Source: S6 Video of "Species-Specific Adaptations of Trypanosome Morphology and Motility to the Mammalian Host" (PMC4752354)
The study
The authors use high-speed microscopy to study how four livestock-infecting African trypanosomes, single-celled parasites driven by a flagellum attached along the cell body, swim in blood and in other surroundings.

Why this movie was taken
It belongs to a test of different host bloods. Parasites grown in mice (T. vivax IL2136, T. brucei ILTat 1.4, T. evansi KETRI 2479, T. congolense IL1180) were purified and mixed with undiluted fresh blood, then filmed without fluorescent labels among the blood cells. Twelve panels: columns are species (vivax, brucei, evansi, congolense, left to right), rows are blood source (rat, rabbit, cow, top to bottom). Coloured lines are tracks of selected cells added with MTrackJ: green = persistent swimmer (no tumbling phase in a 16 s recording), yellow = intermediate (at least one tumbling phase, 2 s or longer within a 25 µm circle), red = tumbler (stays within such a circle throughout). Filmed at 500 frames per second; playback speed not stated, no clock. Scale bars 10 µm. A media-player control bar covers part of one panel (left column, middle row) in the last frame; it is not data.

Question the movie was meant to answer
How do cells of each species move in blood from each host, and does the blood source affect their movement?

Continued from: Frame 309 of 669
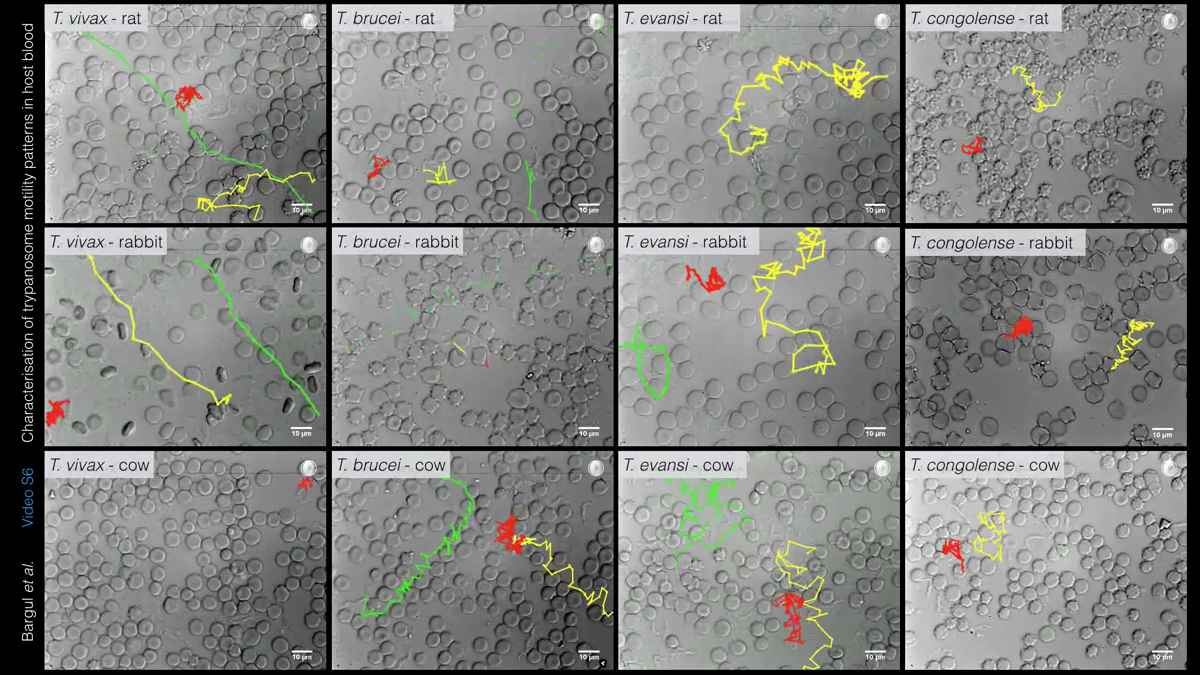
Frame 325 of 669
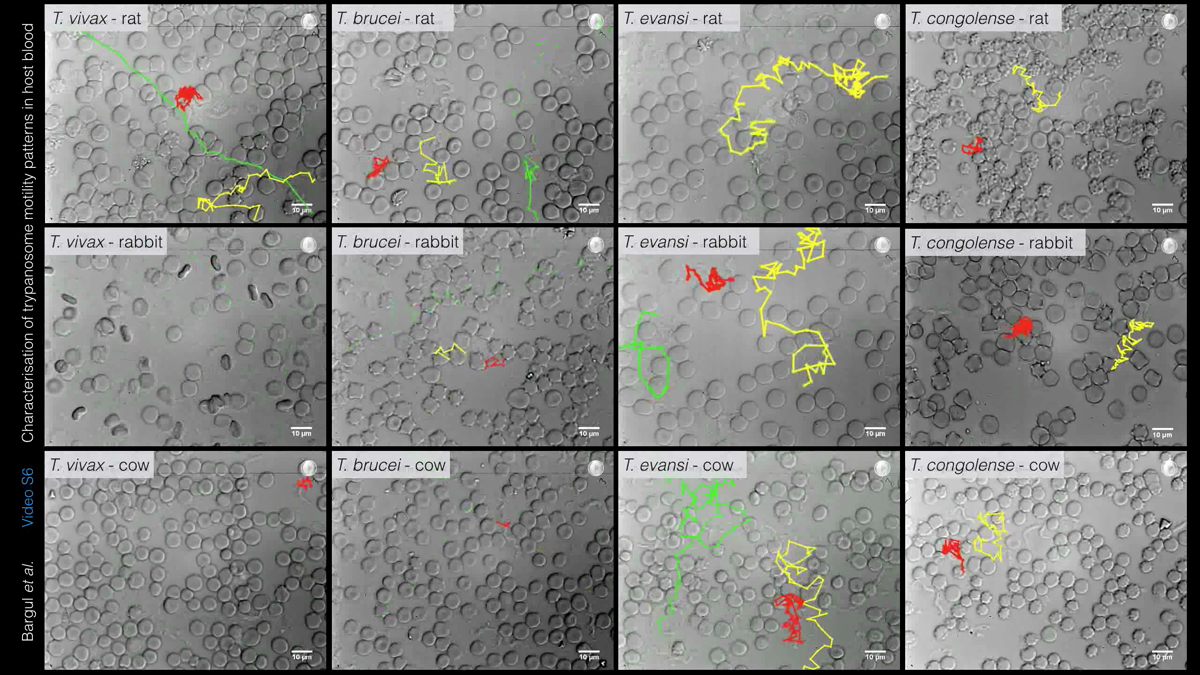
T. evansi can break out of a convoluted search into a long, directed run. In cow blood, the persistent cell leaves its tangle of turns and adds a fairly straight leg, about 35 µm in all from the tangle, between red cells. My earlier remark that such swimming need not carry a cell far therefore describes only a phase of this cell. Its flagellum has probably shifted from frequent reorientation to waves sustained in one direction, though a more open local path could also help. The leg appears abruptly, perhaps through delayed image refresh, so its speed is uncertain. In rabbit blood, the persistent cell starts to curl around a single red cell on the far side of its entry path, turning the opposite way from its first loop, while the intermediate adds only small turns.

The T. brucei–cow recording has looped. Its finished paths repeat the spread seen in the other bloods: about 75 µm net for the persistent cell, 55 µm for the intermediate and 20 µm across for the tumbler. The shorter persistent run is one selected cell, so it does not show a host effect. T. congolense barely changes, and T. vivax in rabbit blood loops again.

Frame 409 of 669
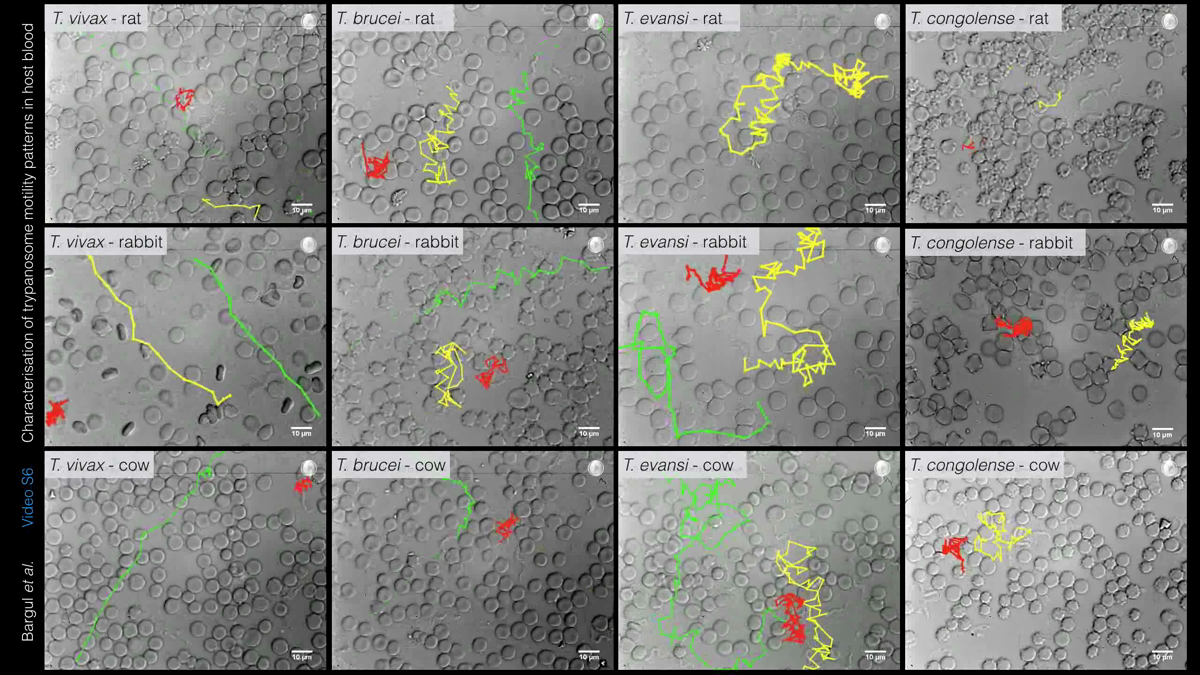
T. evansi breaks out of its loops into directed travel in rabbit blood too. The persistent cell first closes its second loop, around one red cell, so the two loops form a figure of eight turned in opposite senses. It then follows one side of the first loop outward and runs about 90 µm in all, around a sharp corner between widely spaced red cells, before turning back. Opposite turning argues against a fixed bias in its beat and fits steering along red cells, although reversing the wave or changing glass surface could also flip the turn. The intermediate cell works its way about 25 µm sideways in small zigzags. In cow blood, the persistent cell extends its escape run, turns sharply and heads toward the tumbler. The rat intermediate zigzags about 30 µm back to its own earlier path. Phases of reorientation and directed swimming therefore alternate in this species in different bloods, probably as the beat switches between irregular and sustained waves.

T. congolense in rat blood has finished and looped: its intermediate spanned only about 30 µm and its tumbler about 10 µm. The late start of its tracks therefore does not explain their shortness in this sample. Its rabbit tumbler makes a short sally, and its cow intermediate turns sideways, so both still move actively.

T. vivax in rat blood has also looped, after about 140 µm net for the persistent cell. Renewed T. vivax and T. brucei tracks are replays.

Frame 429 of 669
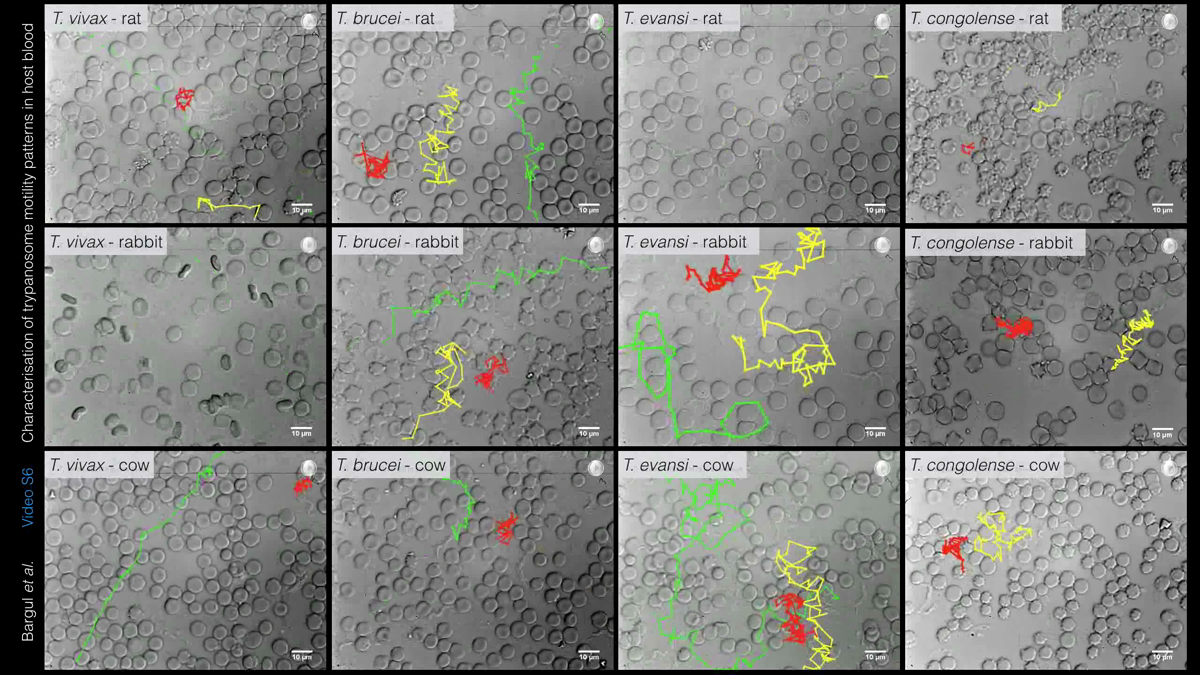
T. evansi goes back to looping after its directed run. In rabbit blood, the persistent cell completes the turn it had begun and closes another loop, about 25 by 18 µm, around a pair of touching red cells in the first half of the interval. It keeps swimming but gains little net distance. Each of its three loops has now enclosed one or two red cells, the first and third turned one way and the second the other, so steering around those cells is a better candidate than an asymmetric beat of one fixed sense. Drag from nearby glass remains possible, and the beat is unresolved. The intermediate cell extends by about 10 µm the leg it had just begun at right angles to its old course, then makes only a small hook. In cow blood, the persistent cell swims about 30 µm on, past the tumbler and across the intermediate's track.

The T. evansi–rat recording loops, so its track resets. The finished intermediate path spanned about 85 µm. Many red cells differ across that seam while a spiky one stays nearly in place, which argues against uniform flow carrying the parasite.

T. congolense barely changes. T. vivax–rabbit loops again, and the growing T. brucei–rabbit tracks are replays.

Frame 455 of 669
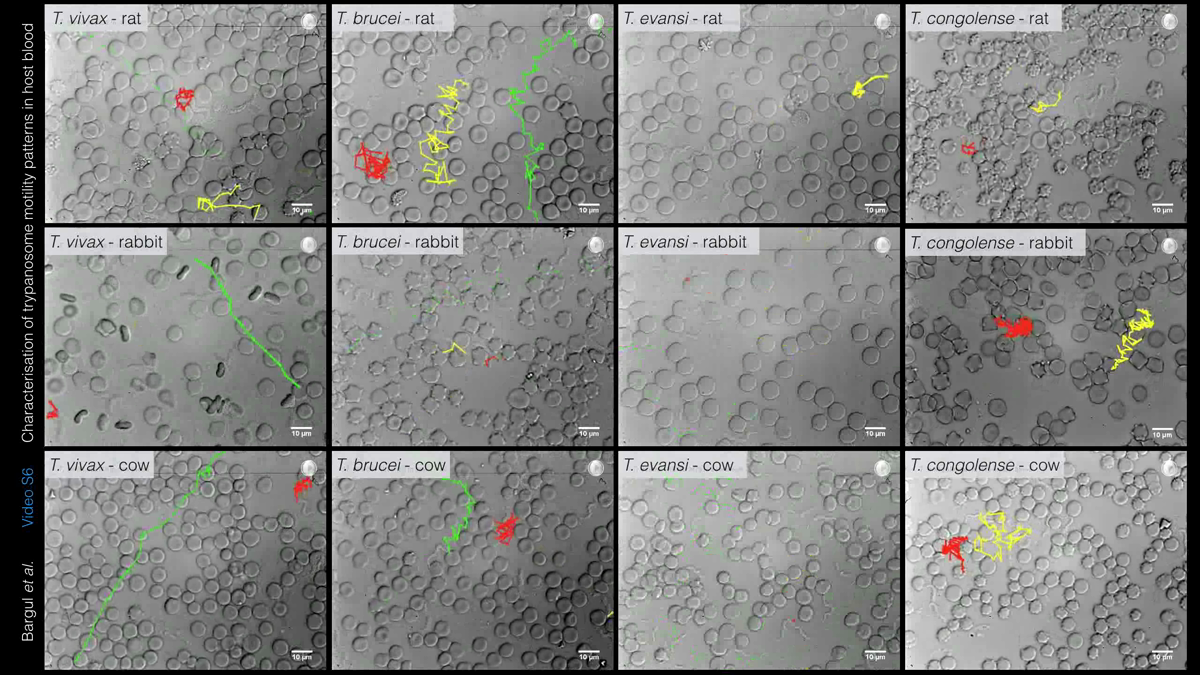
T. evansi keeps circling in rabbit blood: the persistent cell starts a second lap around the same pair of red cells, going the same way and covering roughly half of it a few micrometres from its last track, before the recording restarts. Such repetition is hard to explain by random reorientation. A single steady turning bias does not fit either, because the same cell circled another red cell in the opposite sense earlier. Guidance around the red cells fits best; a change of glass surface or of wave direction between loops could also account for the reversal. The intermediate cell runs about 20 µm back toward its earlier path and then turns in place.

The T. evansi–cow recording has looped too, so all three T. evansi samples are now finished. In cow blood, the persistent cell ranged over about 100 µm by turning, running and turning again, the intermediate spanned about 60 µm, and the tumbler stayed within a patch under 30 µm long. Winding paths with directed legs thus appear in every host blood, which suggests a species trait, although the rat sample shows only an intermediate cell. Many cow red cells have regrouped across the seam, so they are loose obstacles here too.

T. congolense hardly advances in rabbit or cow blood. The other growing tracks are replays.

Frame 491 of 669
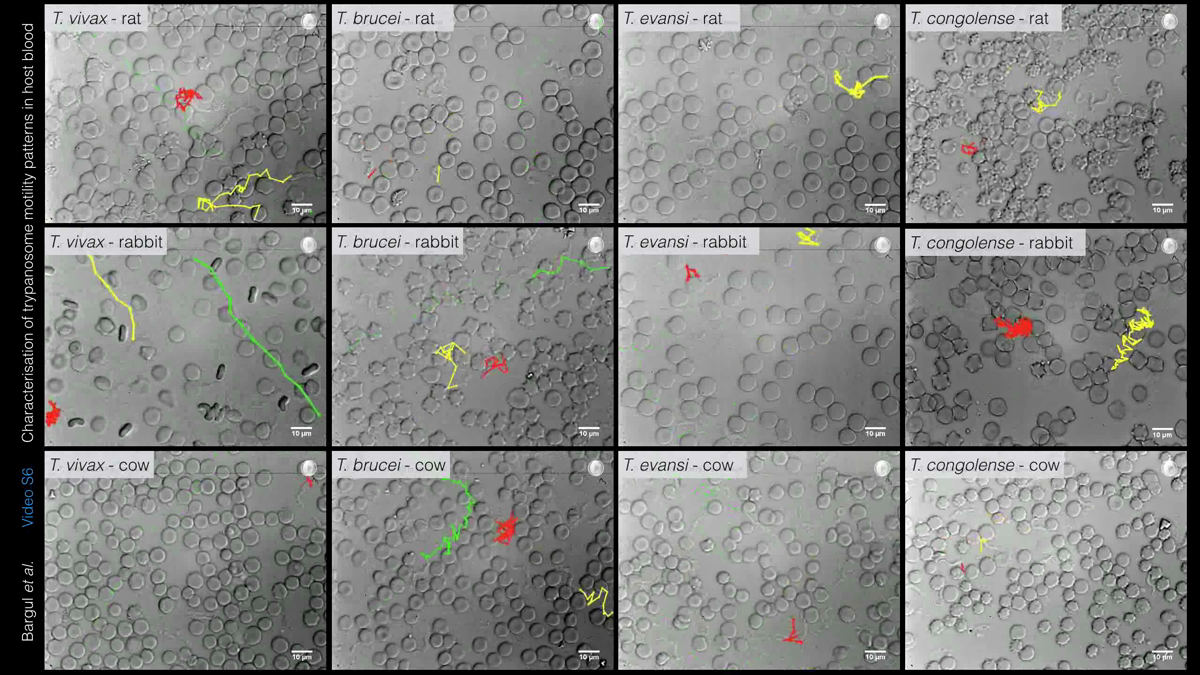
T. congolense in cow blood finishes its recording still searching locally: the intermediate cell has turned repeatedly within an area roughly 28 by 26 µm, and the tumbler within about 13 by 18 µm. The tracks then vanish because of the loop. The intermediate's many crossed legs show that it kept moving, but reorientation cancelled most of its progress. The rat sample ended much the same way, and in rabbit blood the tracked cells add nothing visible now, with the intermediate spanning about 35 µm. Similar confinement among crenated and smooth red cells strengthens the case for a species contribution.

The flagellum probably reverses or loses coordination often. From other work, T. congolense can also bind cells, so brief tethering could add to this, though no attachment is resolved here. Purification damage remains possible, and with no persistent cell tracked, these few paths cannot show whether such swimmers exist. Tracks growing in the other species are replays.

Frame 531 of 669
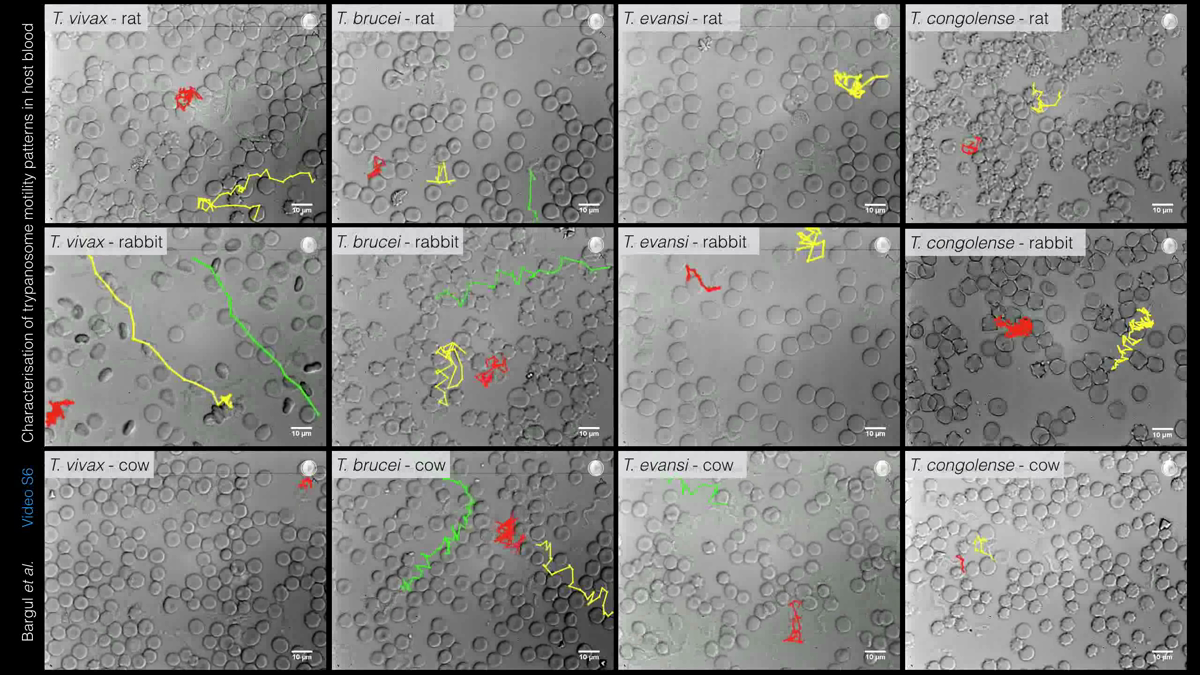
No new swimming behaviour appears. The growing tracks in the other eleven samples replay finished recordings, including T. vivax in rabbit blood running about 50 µm and then folding its path beside the red-cell stack. This repeat is not independent evidence that the stack triggers tumbling. In T. congolense–rabbit the red cells have become as motionless as the parasites, so that recording has ended and is held; it does not mean that the cells have stopped.

The replays do let two persistent swimmers be compared. T. vivax in rabbit blood leaves an almost smooth path, whereas T. brucei in cow and rabbit blood advances with repeated small sideways steps and backward spurs of a few micrometres. T. brucei probably interrupts forward propulsion with brief beat reversals or sideways deflections, while T. vivax sustains its tip-to-base waves longer. Body rotation could also shift the tracked point from side to side, and different tracking intervals could exaggerate the contrast.

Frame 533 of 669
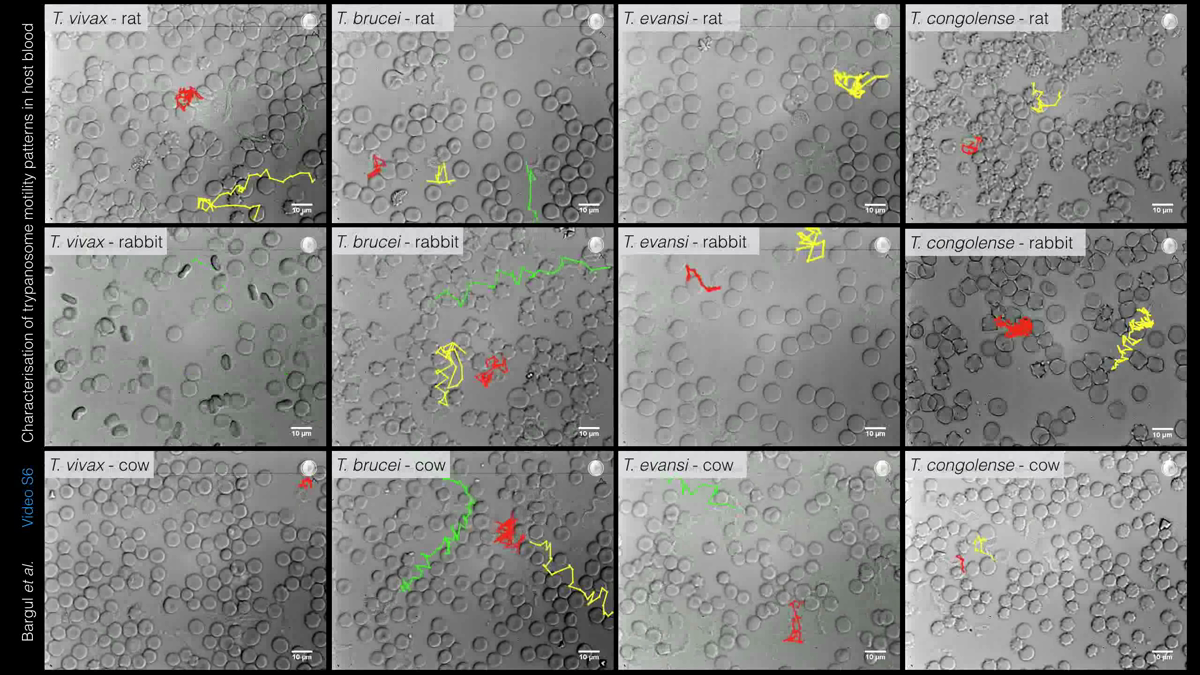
No cell changes its swimming here: the T. vivax-rabbit recording restarts, so its tracks clear and the faint remnants of the persistent path are leftovers. The other samples show no new movement, and T. congolense in rabbit blood is unchanged.

The return to the start does sharpen one point about the intermediate T. vivax. A short red-cell stack already lies almost exactly where its run will end, so the parasite apparently met an existing cluster rather than gathering those cells itself. By the end of the recording the stack sits within a few micrometres of that place but is more tilted and clumped. The flagellum's beating probably jostled it, though loose cells could also settle or roll. This keeps contact plausible as a trigger for the switch to tumbling, perhaps by disturbing coordinated tip-to-base waves, but it remains one encounter by one cell, and a chance switch fits too.

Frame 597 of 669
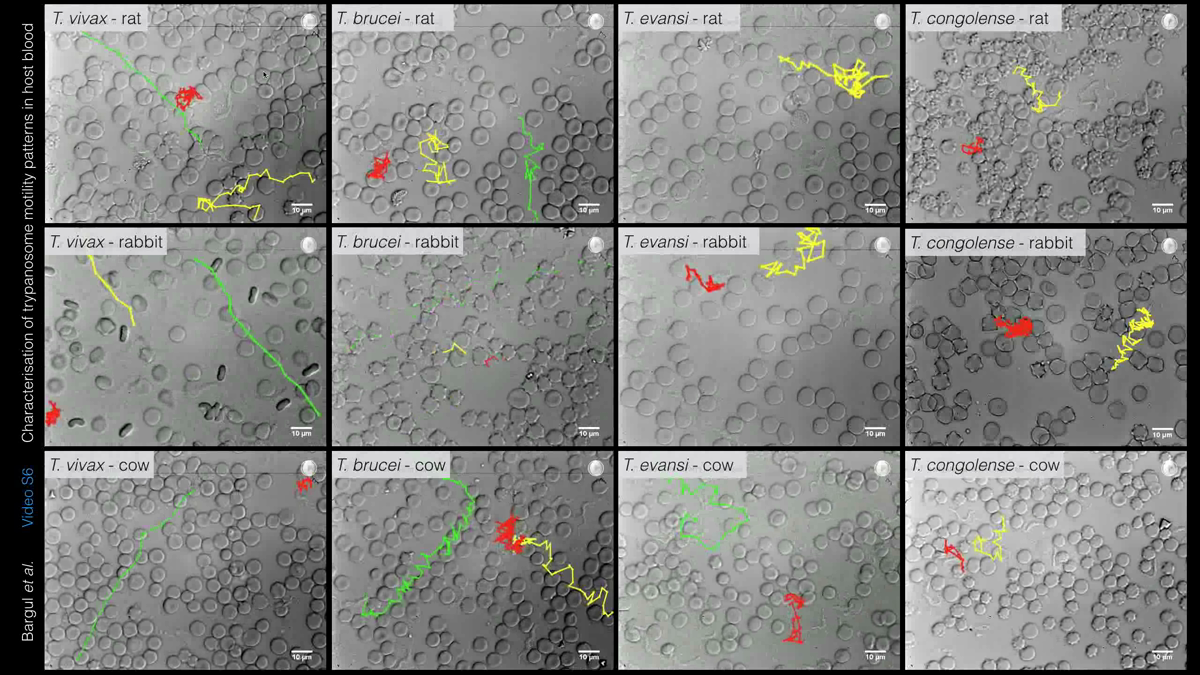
No new swimming behaviour appears, because the growing tracks replay finished recordings, but the replay lets running cells be compared within a single sample. Across the repeats in rabbit blood, the persistent T. vivax covers about 95 µm and the intermediate covers a similar distance before it tumbles, taking roughly a fifth longer. The two therefore run almost equally far and fast while both are swimming. The persistent track ends near the edge of the view after only about a third of the recording, so this sample cannot show how much longer that cell kept running. The difference in mode may reflect what each cell met, or chance in when the tip-to-base wave broke down, rather than a difference in propulsive strength.

Early in this replay, another, untracked T. vivax slips past the red-cell stack and on beyond it without stopping, while the stack shifts and turns slightly. Brushing the stack therefore does not always end a run, and more than one parasite jostles it.

T. congolense in rabbit blood remains held at its end. The T. brucei–rabbit tracks vanish through another loop.

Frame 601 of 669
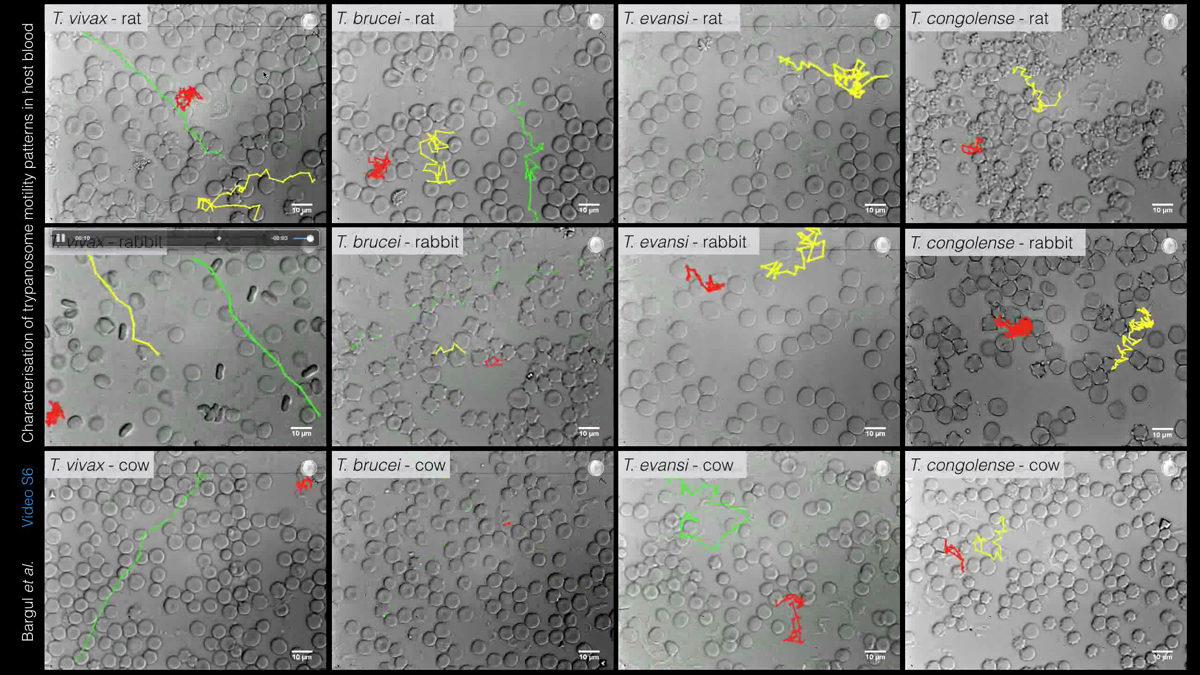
No swimming behaviour is new here, because these are replays, but one shows how a running T. vivax changes course. In rabbit blood, the intermediate cell passes close beside a red cell standing on edge, turns by roughly 60-70° away from it and keeps going for about 14 µm without folding into a knot. The turn happens well before the red-cell stack where it later tumbles, so steering does not need that stack and can occur without a tumbling phase. The flagellar beat may have briefly become asymmetric or reversed; a glancing contact with the red cell would look the same, since the beat is unresolved.

Most of this leg appears abruptly, through delayed image refresh, so its timing alone says nothing about speed. T. brucei in cow blood loses its tracks to a loop, and T. congolense in rabbit blood remains unchanged.

